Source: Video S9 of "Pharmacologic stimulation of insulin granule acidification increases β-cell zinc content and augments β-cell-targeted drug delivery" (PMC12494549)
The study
The authors look for drugs that change the zinc content of insulin-producing β-cells, ask which signalling pathways are involved, and test whether zinc can help deliver zinc-binding drugs to these cells.

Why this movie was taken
It is one of a set comparing vehicle, GR-46611, cAMP, ESI-05 and H89. This one is 10 µM ESI-05, an inhibitor of Epac2, one of the two main effectors of cAMP (the other is PKA). Islets from Ins2-Cre ROSA mT/mG mice were dispersed into cells, plated and left to attach for 24 h. Green is membrane EGFP, marking β-cells; blue is TSQ, a membrane-permeable dye that fluoresces when it binds zinc. Non-β-cells carry mTomato, but the caption lists no red channel here. Drug and TSQ were added together and imaging began immediately, for 4 h. Single panel, live fluorescence. The caption says 50 frames, but the file has 60, so the exact frame interval is uncertain; no clock or scale bar is visible.

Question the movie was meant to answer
Does the TSQ zinc signal in β-cells change over 4 h with ESI-05, and if so how and where?

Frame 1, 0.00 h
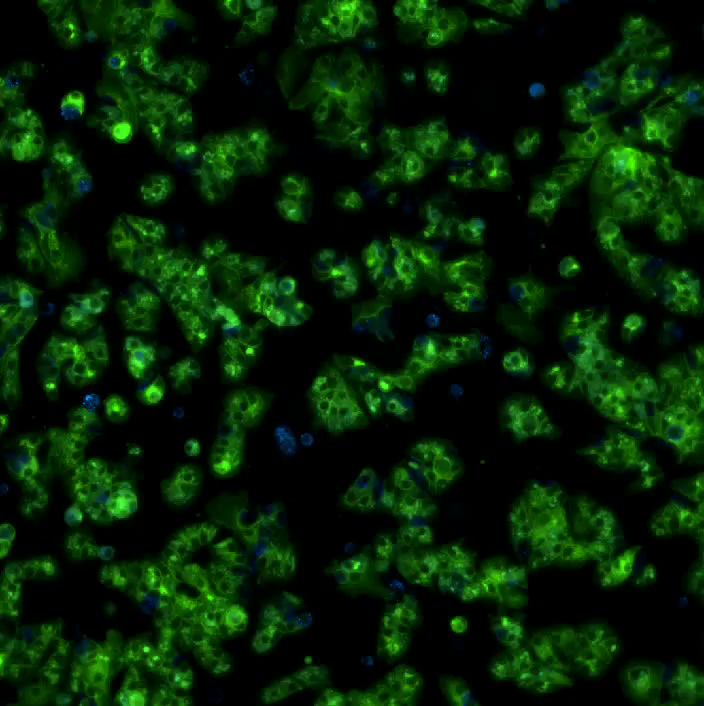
Pancreatic β-cells hold unusually large amounts of zinc because the transporter ZnT8 loads it into insulin granules, where it packs insulin into hexamers; exocytosis releases both together. Cytosolic zinc is far scarcer and mostly protein-bound. In β-cells generally, cAMP promotes secretion through PKA and Epac2, which acts on Rap1 and the granule docking machinery. ESI-05 blocks the Epac2 arm, so this experiment asks whether that arm helps set zinc content, through release, uptake or storage.

The dispersed β-cells have attached and regrouped into islands and cords, with a few still single and rounded. Membrane EGFP outlines their contacts and also marks internal membranes around unlabelled round areas, probably nuclei. TSQ is still weak in most β-cells, with a modest signal in some single cells and parts of clusters. The clearest TSQ signal is in scattered, often rounded EGFP-negative cells, some of it speckled. These could be non-β islet cells, unrecombined β-cells or dying cells whose damaged membranes admit dye or expose zinc; without mTomato they cannot be separated.

This is a starting state, not a measure of zinc-poor β-cells: dye and drug have only just arrived, so an early TSQ rise could be dye loading, and only the vehicle movie can separate that from Epac2 inhibition.

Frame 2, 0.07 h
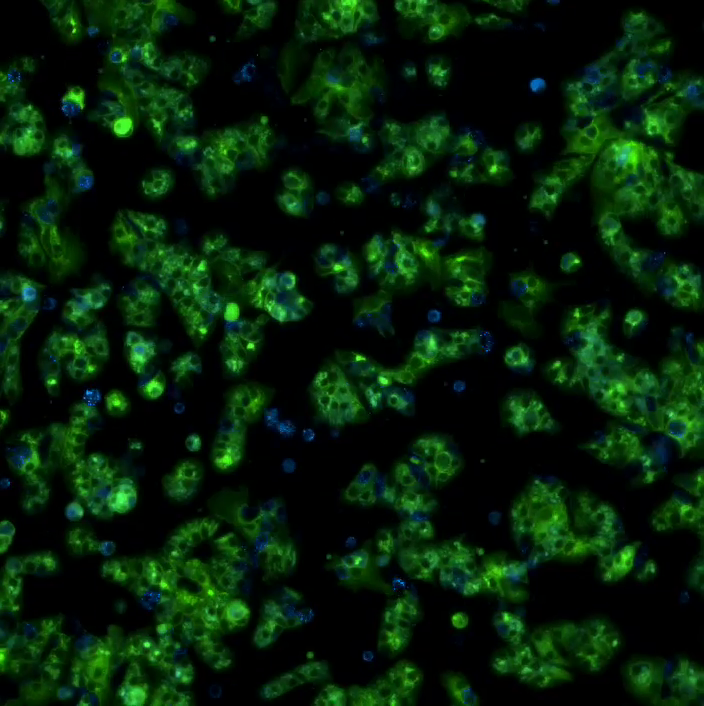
TSQ is now reaching zinc inside the cells. Within about four minutes its signal rises slightly across many β-cell clusters, where it overlaps the EGFP-rich cytoplasm and leaves the round, probably nuclear areas darker. Dye entry and binding to zinc that was already there is the simplest explanation. Faster net zinc uptake or less granule release under Epac2 block could add to it, but a rise this early and widespread cannot show that.

The EGFP-negative cells gain more visibly, and several now show distinct puncta. These probably mark zinc in vesicles such as granules, endosomes or lysosomes, although somewhat sharper focus may help reveal them. A few faint, round TSQ-positive cells also appear in open spaces, probably loosely attached cells drifting or settling into the focal plane.

The β-cell clusters keep their shape and contacts, so there is no sign of acute toxicity. One bright, elongated EGFP-positive body beside a cord now looks compact and oval, having either rounded up or shifted.

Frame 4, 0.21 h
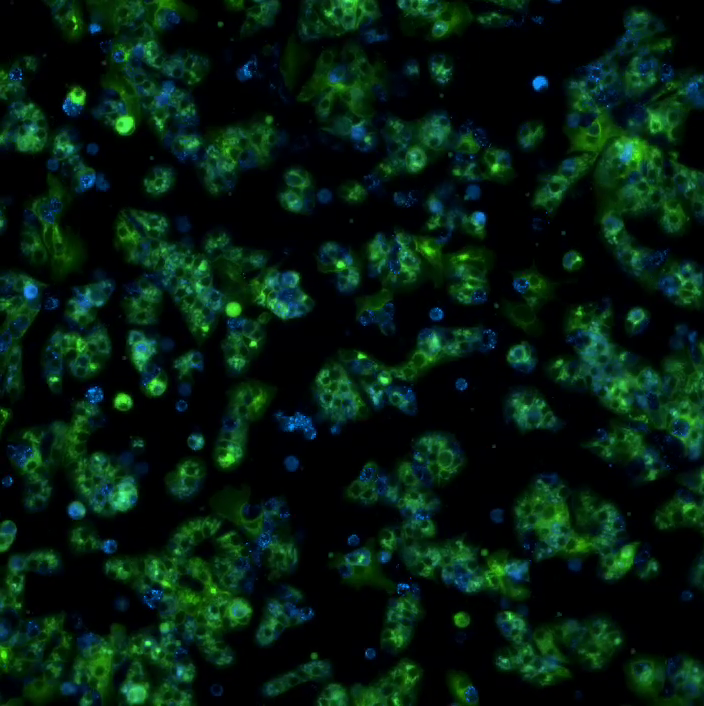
TSQ keeps finding zinc, and the signal is spreading unevenly between cell types. Most β-cell clusters gain a diffuse haze over their EGFP-rich cytoplasm. EGFP does not brighten alongside it, so a general intensity or focus change cannot explain the gain. The rise builds over both steps, more clearly in the second, which fits dye still equilibrating with existing zinc. An Epac2 effect still cannot be separated from loading.

The EGFP-negative cells, both in and beside the clusters, gain more strongly, and their puncta multiply and sharpen. This favours zinc or dye concentrated in vesicles over simple leakiness, since a cell with a failed membrane would probably stain more evenly. A few uniformly bright round cells do look that way and may be dying.

Several speckled cells in the gap between cords draw into one clump, probably by adhesion or drift. The compact EGFP-positive body becomes rounder still, so it was rounding up rather than just shifting. The β-cell islands otherwise stay intact.

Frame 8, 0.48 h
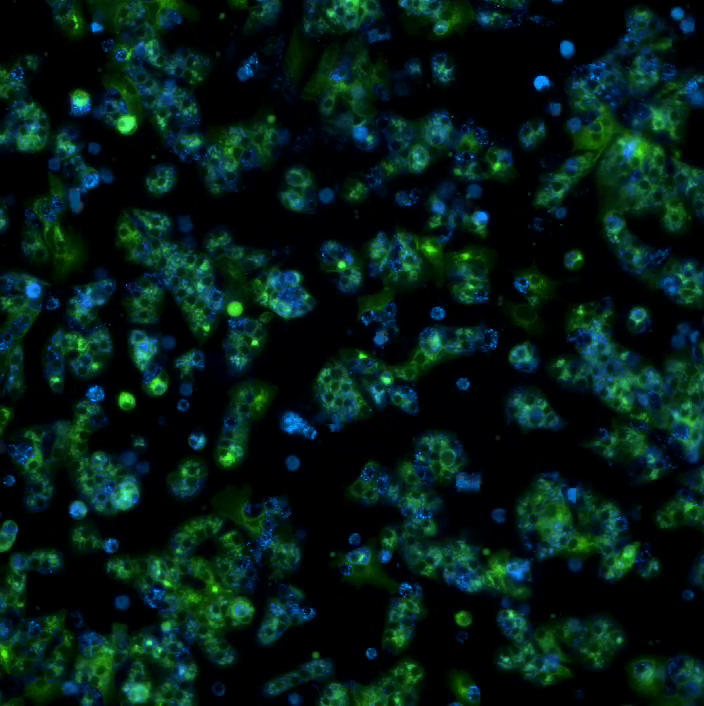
The β-cells keep gaining TSQ-visible zinc half an hour in, so the rise has outlasted the first minutes of dye entry. The haze over their EGFP-rich cytoplasm deepens gradually across most clusters while EGFP stays level or dims slightly, so the balance shifts toward TSQ. Slow dye equilibration still explains this. If Epac2 block slows granule release, retained zinc could add to it, but the vehicle movie is needed to tell.

Puncta become more numerous in EGFP-negative cells within and along the clusters, so the zinc-dye signal there stays compartmentalised, probably in vesicles.

The speckled clump between cords contracts into a compact, brighter mass; its cells are probably adhering or rounding up together, and this packing may account for part of the brightening. More evenly TSQ-bright bodies appear in open spaces, some already settled and others abrupt arrivals with blocky, compression-distorted outlines. They are probably detached or dying cells drifting into view, not attached cells suddenly accumulating zinc. The β-cell islands hold their contacts.

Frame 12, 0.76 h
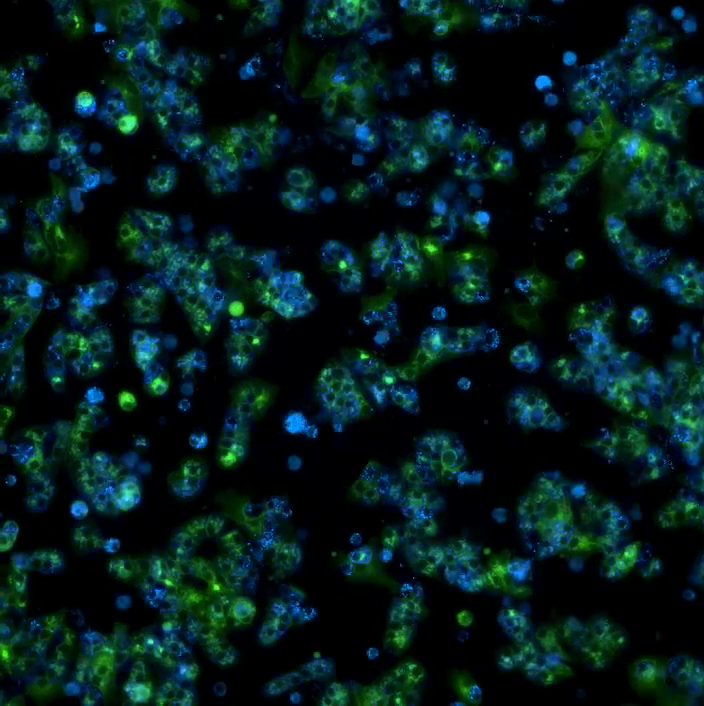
The β-cells keep gaining TSQ signal three-quarters of an hour in, and the rise is slow and shared rather than sudden in any one cell. It deepens over the cytoplasm in most islands and cords, while the round, probably nuclear areas stay dark and EGFP holds level, so the shift toward TSQ is a real gain in TSQ rather than a loss of EGFP. The gain is about a fifth over this interval, smaller than in the one before. Such a slowing rise fits dye equilibration; the paper's vehicle movies also rise at this stage, so retained zinc under Epac2 block is not needed to explain it.

The increase remains uneven: some mixed clusters, including their EGFP-poor cells, brighten well above their neighbours, so zinc stores or dye uptake probably differ from cell to cell.

The speckled clump between cords has pulled into a rounder mass with a small lobe beside it, supporting adhesion and compaction. Several recent arrivals in the open spaces stay put and now look like rounded cells, which fits detached cells settling. The β-cell islands keep their contacts, with no sign of widespread toxicity.

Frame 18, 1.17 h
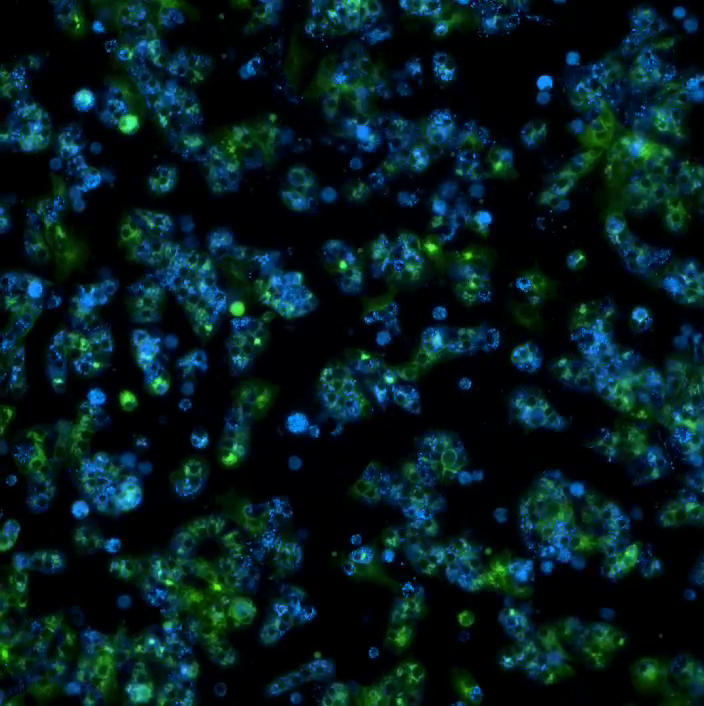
The β-cells are still gaining TSQ-visible zinc past one hour, but the rise is slowing toward a plateau: it amounts to about a tenth over this interval, and some parts of islands already slip back. The signal is also becoming grainier, with bright puncta standing out over the haze in many EGFP-outlined islands and cords. Zinc or dye is probably concentrating in vesicles, possibly insulin granules or acidic compartments, though slightly crisper focus may help and some puncta could belong to overlapping EGFP-negative cells. Such a pattern would suit zinc held in unreleased granules under Epac2 block, but continued dye loading into those stores explains it equally well.

Two local changes are faster than this shared climb. Along one edge of a large island, several round TSQ-bright bodies appear together at about 1.1 h, between one frame and the next. Arrival that abrupt suggests loose cells settling against the island rather than attached cells filling with zinc. Elsewhere, a speckled EGFP-negative cell shifts across a rounded EGFP-positive one until the pair looks almost evenly TSQ-bright. The EGFP itself does not fade, so this is better read as two overlapping cells than as a β-cell dying. Most islands keep their contacts.

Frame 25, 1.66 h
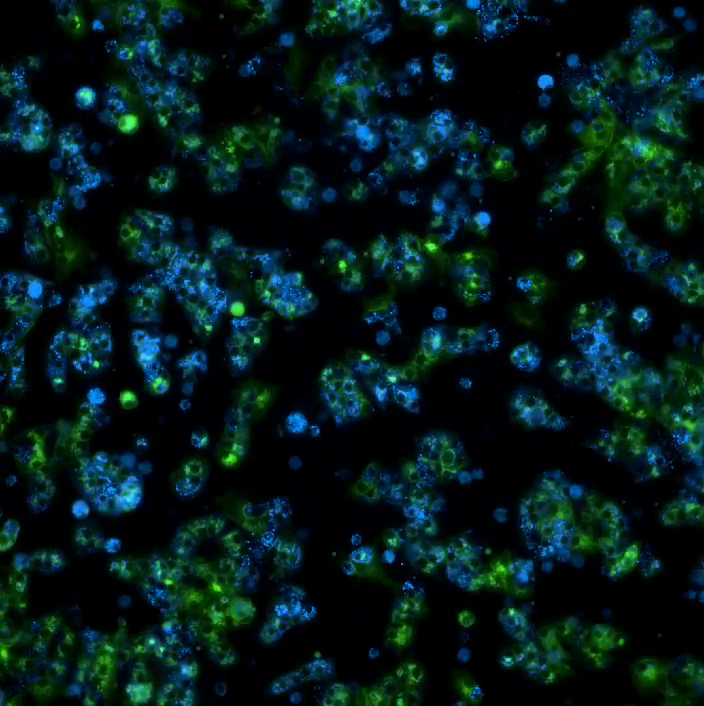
The β-cells' shared TSQ climb has stalled and, in most islands, slipped back, by roughly 15% on average. The diffuse haze over their EGFP-rich cytoplasm thins gradually, while EGFP nearly holds, so a general loss of light does not explain it. The puncta largely persist, leaving signal more confined to vesicle-like spots and the probable nuclear areas darker.

Dye loading alone predicts a plateau, so something now removes or hides diffuse signal. Zinc or dye may be moving into vesicles or leaving the cells; slightly sharper focus could also thin the haze. TSQ bleaching is a weaker explanation, because in the paper's vehicle movies TSQ is still rising at this time, provided the illumination was the same. The reversal runs against the earlier idea that Epac2 block steadily builds up retained zinc. In β-cells stimulated through cAMP, an Epac inhibitor strongly reduced granule release [PMC6557626], which would predict retention rather than loss.

The change is uneven: several mixed or EGFP-poor clusters stay bright. The islands keep their contacts, and only a few rounded cells come or go in the gaps, so widespread cell loss is not driving the decline.

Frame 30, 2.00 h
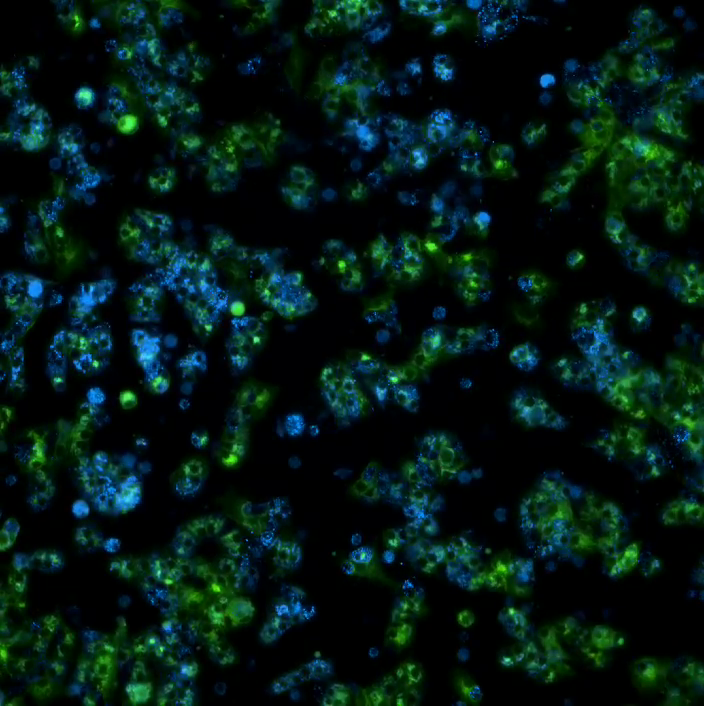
The β-cells keep losing diffuse TSQ signal, so the reversal is a sustained slow decline rather than flicker. Another fifth or so of their TSQ goes in this interval, mainly from the cytoplasmic haze, while membrane EGFP stays about level. Puncta remain visible in both β-cells and EGFP-negative cells, so the vesicle-like pool, possibly granules or acidic compartments, seems to hold its signal somewhat better than the diffuse pool.

EGFP-poor clusters dim as well, which favours a shared cause such as dye leaving cells or a shift in zinc binding. Insulin-granule release from β-cells alone would not explain it. Simple TSQ bleaching fits less well, since the vehicle movies still rise in both cell groups at this time. A smaller zinc loss specific to β-cells could still be hidden in this trend, and a shared fall does not single out Epac2.

The fading is still uneven, with some mixed clusters and rounded cells staying bright. A few rounded TSQ-positive bodies beside the islands shift a short way, as loosely attached cells would. Islands otherwise keep their shape and contacts, so cell loss does not account for the decline.

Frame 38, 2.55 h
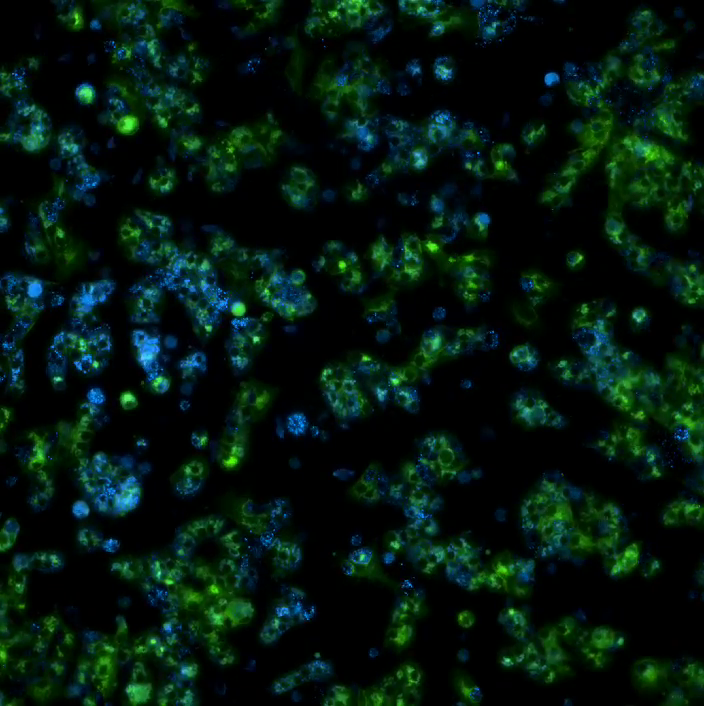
The β-cells continue to lose TSQ-visible zinc. The decline is gradual and now plainly reaches the punctate pool: in many islands and cords the vesicle-like spots are fewer or fainter as well as the haze, while membrane EGFP stays level. With puncta fading too, simple movement of zinc from cytosol into vesicles is a weaker explanation. Dye efflux, weaker zinc binding or real zinc loss fits better. The vehicle movies keep gaining TSQ here, so bleaching would have to be stronger under these conditions to account for the fall.

EGFP-poor cells fade too, so β-cell secretion alone still cannot account for it. Yet several mixed clusters remain strongly stained, so zinc stores or dye retention probably differ between cells. The compact speckled mass between cords now shows coarser, more separate puncta on a darker background, as if its diffuse signal is fading or its vesicles are clustering.

Islands keep their shape, and one EGFP-positive cell now stands out as rounded at an island edge. There is still no mass cell loss, and Epac2's contribution remains unresolved.

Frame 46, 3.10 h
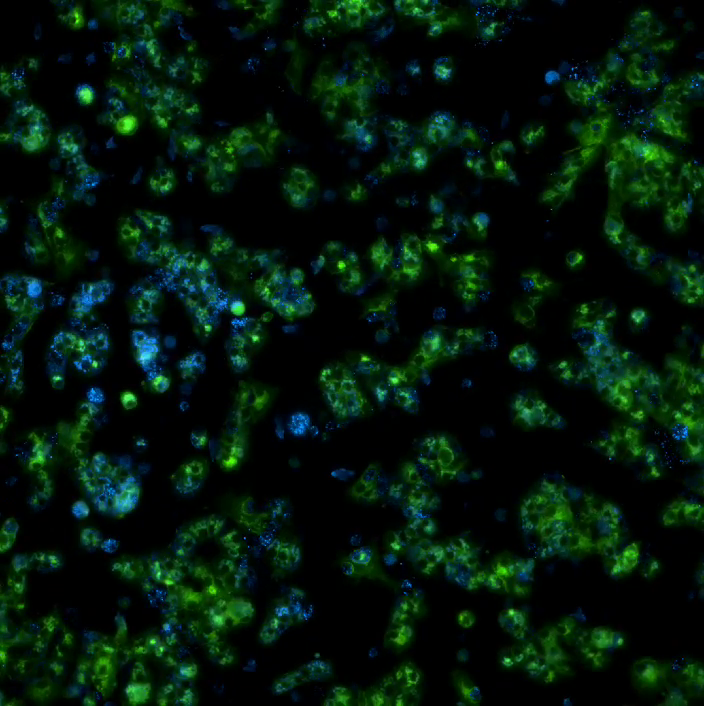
The β-cells keep losing TSQ-visible zinc at three hours, slowly and without a sudden step. The cytoplasmic haze and many puncta fade by about another quarter overall in islands and cords while membrane EGFP holds. The strongly stained mixed clusters dim by about a fifth, so even zinc- or dye-rich cells share the decline.

Some EGFP-poor areas go the other way. Discrete puncta become clearer and more numerous along the edge of a large island and beside a few other clusters, spread out as if in thin, flattened cells. These cells are probably non-β cells holding zinc or dye in endosomes or lysosomes, perhaps taken up from dying neighbours. Slightly crisper focus near the substrate may help reveal them and thin the haze, but uniform bleaching alone fits poorly.

The speckled mass between cords also keeps its size and its TSQ through this interval, while β-cell signal falls around it. That again points to stores that retain zinc or dye rather than to one uniform fading of the stain. The islands keep their contacts, so the decline is not mass β-cell loss.

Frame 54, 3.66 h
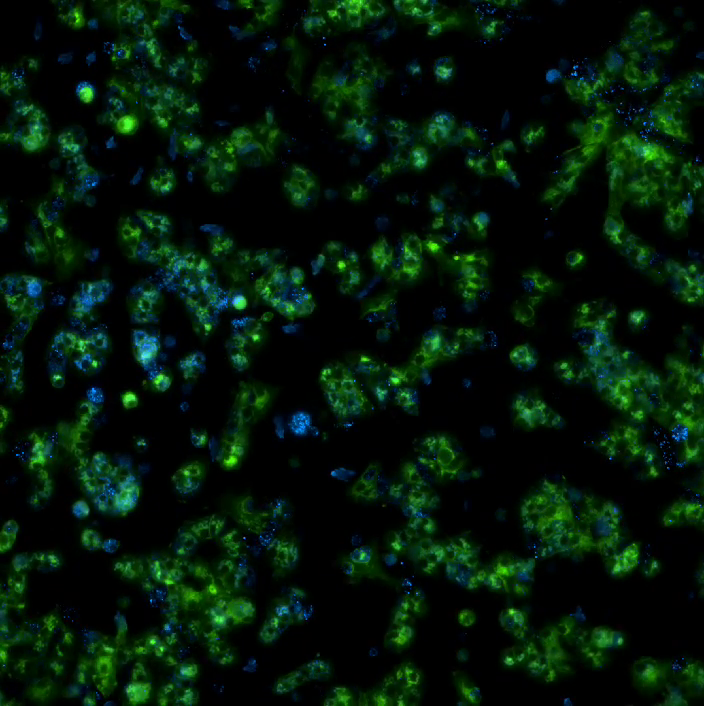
The β-cells' slow loss of TSQ-visible zinc continues. It is now small in absolute terms but still takes about a fifth of what remained, while EGFP barely changes. Strongly and weakly stained clusters lose a similar share, as expected if zinc or dye leaves each pool in proportion to what it holds. Nothing suggests late zinc accumulation in the β-cell islands under Epac2 block.

The scattered puncta in thin, EGFP-poor areas beside the large islands sharpen and brighten further. This strengthens the view that some cells keep zinc or dye in endosome- or lysosome-like vesicles. Flat, angular TSQ-positive bodies in open spaces also become crisper, so focus nearer the substrate probably contributes. Their shape suggests that some are debris or dye precipitate, not the detached cells I proposed earlier.

One rounded EGFP-positive cell beside a cord gains TSQ by about a fifth as it shifts slightly. The gain is on the side facing a TSQ-bright neighbour and its EGFP is steady, so overlap with that neighbour is likelier than a dying β-cell exposing bound zinc. The islands themselves remain intact.

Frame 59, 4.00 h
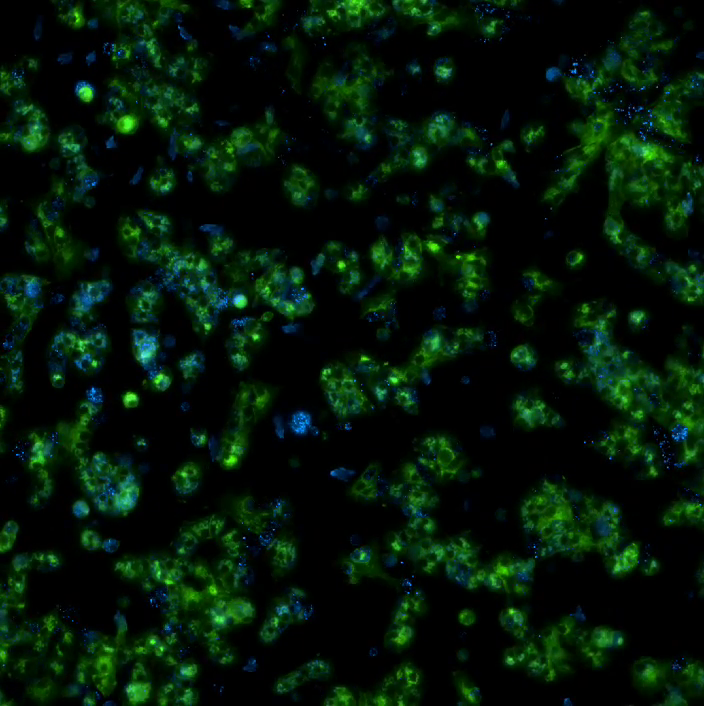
The β-cells end the four hours with TSQ-visible zinc still drifting down, by about a tenth over this last interval, while EGFP and the islands' shape and contacts barely change. The rounded EGFP-positive cell beside a cord gains slightly more TSQ on its neighbour's side and does not lyse. Puncta persist in the EGFP-poor areas and the speckled mass, so vesicle-like stores there still hold zinc or dye.

Over the whole movie, β-cell TSQ rose for a little over an hour, then declined with slowing speed to about 30% of its peak, unevenly between cells. The rise probably includes dye loading. The fall could be dye efflux or real zinc loss, with some bleaching possible, and because EGFP-poor cells shared much of it, β-cell secretion alone is a poor explanation. With Epac2 inhibited, the β-cells show no sustained zinc build-up and no mass death. In the vehicle movies TSQ rises for nearly the whole four hours, so this curve differs from control. The movie with added cAMP shows almost the same rise and fall, however, so the difference cannot be assigned to Epac2 from these films.

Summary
Β-cells load zinc into insulin granules through ZnT8 and lose it when they secrete. Epac2, which ESI-05 blocks, is one route by which cAMP promotes that release. TSQ reports the zinc it can reach and bind, so its signal also depends on dye entry and retention. At 0 h, β-cells marked by membrane EGFP showed weak TSQ. The signal rose within minutes, deepened through 0.48 and 0.76 h over the cytoplasm but not the probable nuclei, then slowed, became more punctate and peaked at about 1.2 h. By 1.66 h it had begun to fall while EGFP held. The haze thinned first, then many puncta faded by 2.55 h, and the decline slowed after 3.1 h. At 4 h, TSQ averaged about 30% of its peak, yet most β-cell areas were still above their very low starting level. EGFP-poor cells shared much of the rise and fall, but some kept or gained bright puncta. Islands largely kept their contacts, so mass cell loss did not drive the decline.

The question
Yes, TSQ changes in β-cells under ESI-05: it rises for a little over an hour, then falls slowly to 4 h, without sustained accumulation. The change lies in cytoplasmic haze and vesicle-like puncta, and differs between clusters. The frames at 0, 0.48, 1.17, 1.66, 2.55 and 4 h show this. The paper's vehicle movies look different: TSQ rises for nearly the whole four hours in β-cells and EGFP-negative cells. Ordinary dye loading and bleaching, if imaging was the same, therefore do not explain the fall; dye efflux or real zinc loss is likelier. Attribution to Epac2 is still not secure. EGFP-negative cells fall too, the movie with cAMP, which should activate Epac2, shows almost the same curve, and each condition is one field, so a shared plate or session effect is possible. Less granule release under Epac inhibition [PMC6557626] would also predict retained zinc, not loss. Granule identity and exact timing remain uncertain.

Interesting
1. Neighbouring clusters differ: some mixed clusters still stain strongly at 2.55 h while others have faded. β-cells may differ in zinc stores or dye retention. The difference is clear, its cause uncertain. Single-cell TSQ traces, followed by ZnT8 and insulin staining and a zinc chelator such as TPEN, would test this.

2. Puncta sharpen in EGFP-poor areas beside large islands between 2.55 and 3.7 h and persist to 4 h, while β-cell signal falls. Thin non-β cells may hold zinc or dye in lysosomes, possibly after taking up β-cell material. I am fairly confident of the puncta, but focus may contribute and uptake is a guess. mTomato, a lysosomal marker and z-stacks would help.

3. Speckled EGFP-negative cells between cords gather into one clump by 0.21 h and a compact mass by 0.76 h. Its puncta become coarser by 2.55 h, and it then keeps its TSQ to 4 h while the β-cells fade, which argues against uniform bleaching. They may be adhering non-β cells or dying cells with vesicular zinc. Compaction is clear, identity is not. mTomato, glucagon or macrophage markers and a viability dye would distinguish them.

